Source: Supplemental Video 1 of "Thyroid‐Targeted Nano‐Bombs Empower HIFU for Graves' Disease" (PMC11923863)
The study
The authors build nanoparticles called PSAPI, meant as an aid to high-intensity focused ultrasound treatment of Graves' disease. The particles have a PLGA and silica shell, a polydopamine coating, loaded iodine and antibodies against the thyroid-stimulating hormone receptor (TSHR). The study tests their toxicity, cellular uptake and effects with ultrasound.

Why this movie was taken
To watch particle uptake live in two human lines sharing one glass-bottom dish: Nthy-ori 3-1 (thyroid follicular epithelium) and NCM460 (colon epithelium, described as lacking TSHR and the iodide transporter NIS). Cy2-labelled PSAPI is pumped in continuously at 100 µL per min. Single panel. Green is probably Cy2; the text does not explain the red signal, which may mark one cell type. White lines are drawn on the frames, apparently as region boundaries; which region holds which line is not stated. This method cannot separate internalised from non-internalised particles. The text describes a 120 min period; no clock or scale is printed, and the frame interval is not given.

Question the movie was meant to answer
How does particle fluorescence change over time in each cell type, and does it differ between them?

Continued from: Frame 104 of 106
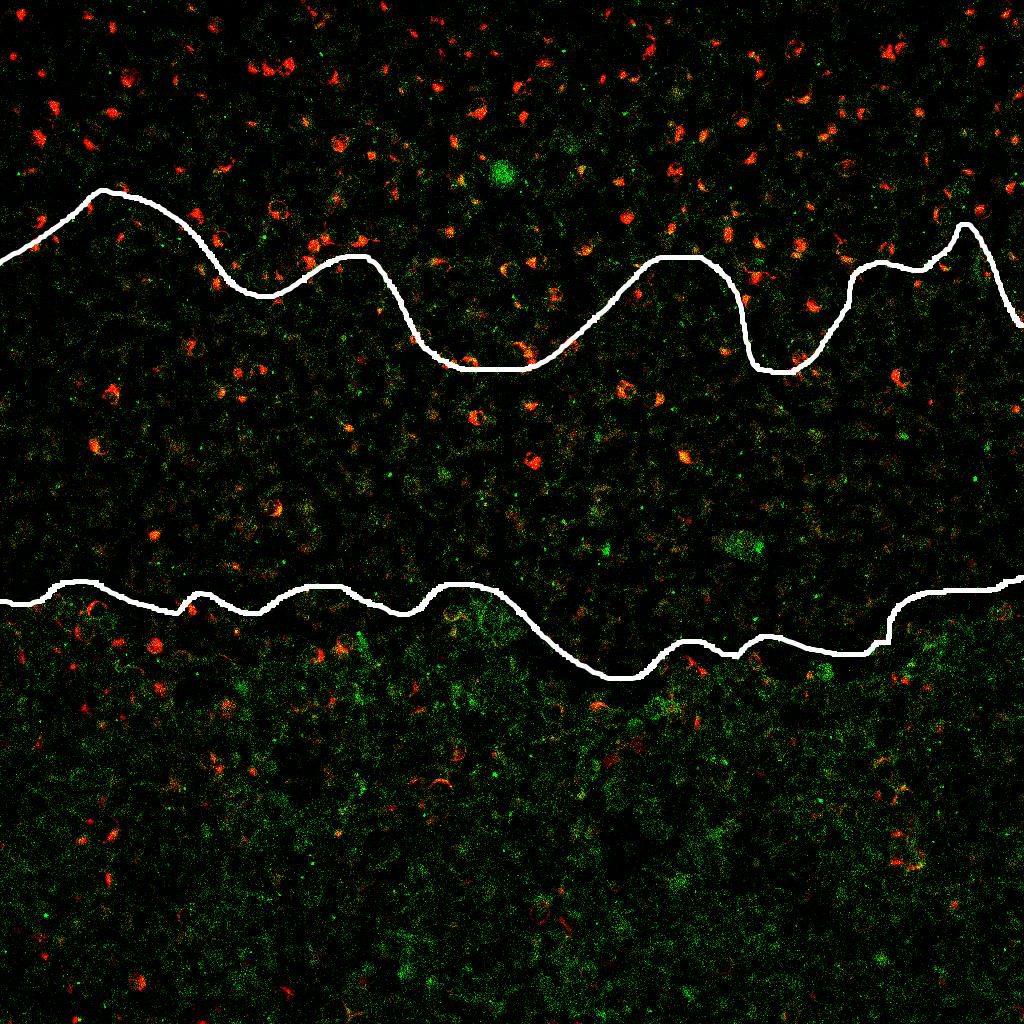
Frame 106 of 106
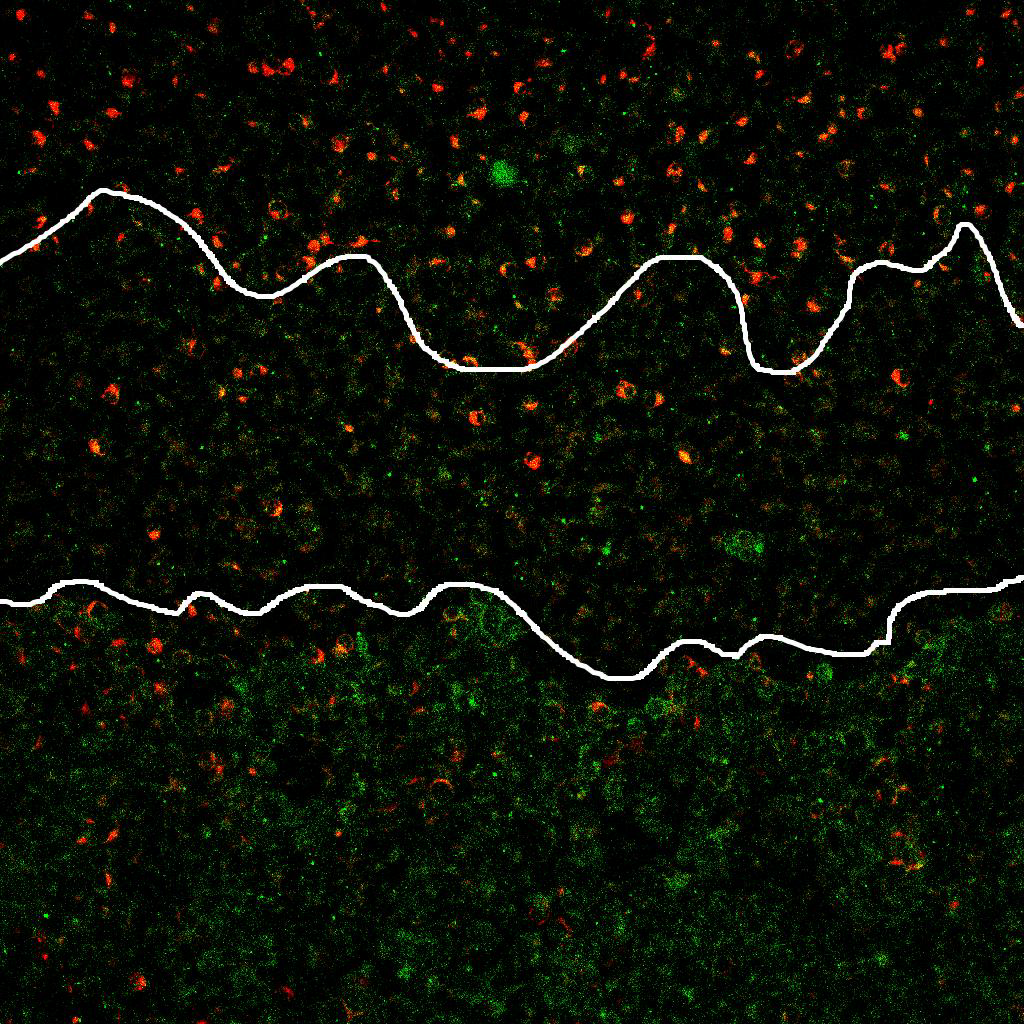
The dim population ends the movie still holding more PSAPI than the brightly labelled territory or the gap, about 1.6 to 1.7 times as much on average, with little net gain over this last short interval. Its Cy2 haze looks slightly smoother, and some dense patches just behind the margin lose definition, while a few rounded outlines and the larger unfilled area persist. Particles there are probably still attached, with small focus or detection changes altering local detail. The dense deposit among the bright cells remains, and cells hold position.

Across the movie, Cy2 rose gradually in both territories and in the gap, and the difference emerged because the dim one rose faster. That would fit TSHR-guided capture if the dim cells are the thyroid line and keep the receptor, but adhesion, cell density or layer height could also produce it. The flattening of the last few frames is too brief to show saturation, because particles sticking non-specifically or piling up could keep adding signal even after receptor sites were filled. Retained Cy2 therefore shows association, not receptor dependence or internalisation.

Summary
Anti-TSHR antibodies should let PSAPI dock on cells bearing the receptor, where endocytosis could draw it in; its polydopamine coat may also stick without a receptor. Two cell territories flanking a sparsely labelled gap met the same infused particles. Neither held visible Cy2 in frames 1–5. At frame 6 a few deposits appeared in both, and at frame 12 the signal stepped up dish-wide, probably mostly through focus or detection. Cy2 then rose gradually everywhere. The territory bright in the second label led slightly until about frame 36; the dim one then overtook it, filling from the margin facing the gap inwards. A shared dip of nearly a quarter (frames 43–49) and a one-frame spike of about 40% (frame 62) look like detection changes, not biology. Steady gain ran from frame 50 to about 101, then nearly stopped. Cells largely held position. No clock is printed; if the movie spans the described 120 min evenly, each frame is roughly 1.1 min.

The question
The movie answers this partly. Cy2 rises from almost nothing in both territories and in the gap, and faster in the dim one: level with the bright one near frame 37, about 1.5 times it by frame 61 and 1.7 times by frame 106. The gap catches up with the bright territory at about frame 91. The difference is one of degree. Which territory is thyroid is not stated, so the movie alone cannot assign the higher signal to Nthy-ori 3-1 or to TSHR. Other work disagrees on whether that line keeps TSHR: one study barely detected its transcript [PMC7577408] and another saw no cAMP response to TSH until the receptor was added [PMC11850033], while a third found the protein [PMC13116956]. Adhesion, cell density or layer height could also produce the difference. Focus and detection changes blur the rates, and bound particles cannot be told from internalised ones.

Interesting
First, a few cell-sized bodies hold dense Cy2 from frame 6, well before their neighbours. The densest, among the bright cells, changes little after frame 12 apart from the shared dip and spike. They may be dying cells with leaky membranes, or settled aggregates. I'm moderately sure the early onset is real, but unsure of its cause. A viability dye and particles without antibody would help.

Second, the second label changes from compact spots (frame 1) to rings and crescents (frames 39–106) in many cells. Organelles may be gathering beside nuclei or vacuoles, but optics are a strong rival. In frames 1–7 the view flips back and forth between two states, with frame 2 matching frames 7–11, so focus changed or the early frames are out of time order. Z-stacks with nuclear and lysosomal dyes, with and without PSAPI, would decide.

Third, the gap fills with faint, fixed, cell-sized patches of both signals, clear by frame 90. Cy2 there pairs with the second label more closely than in either territory. I think they are probably weakly labelled cells, so the gap is not a cell-free background. Transmitted light and a membrane dye would show this; line-specific markers would identify them.

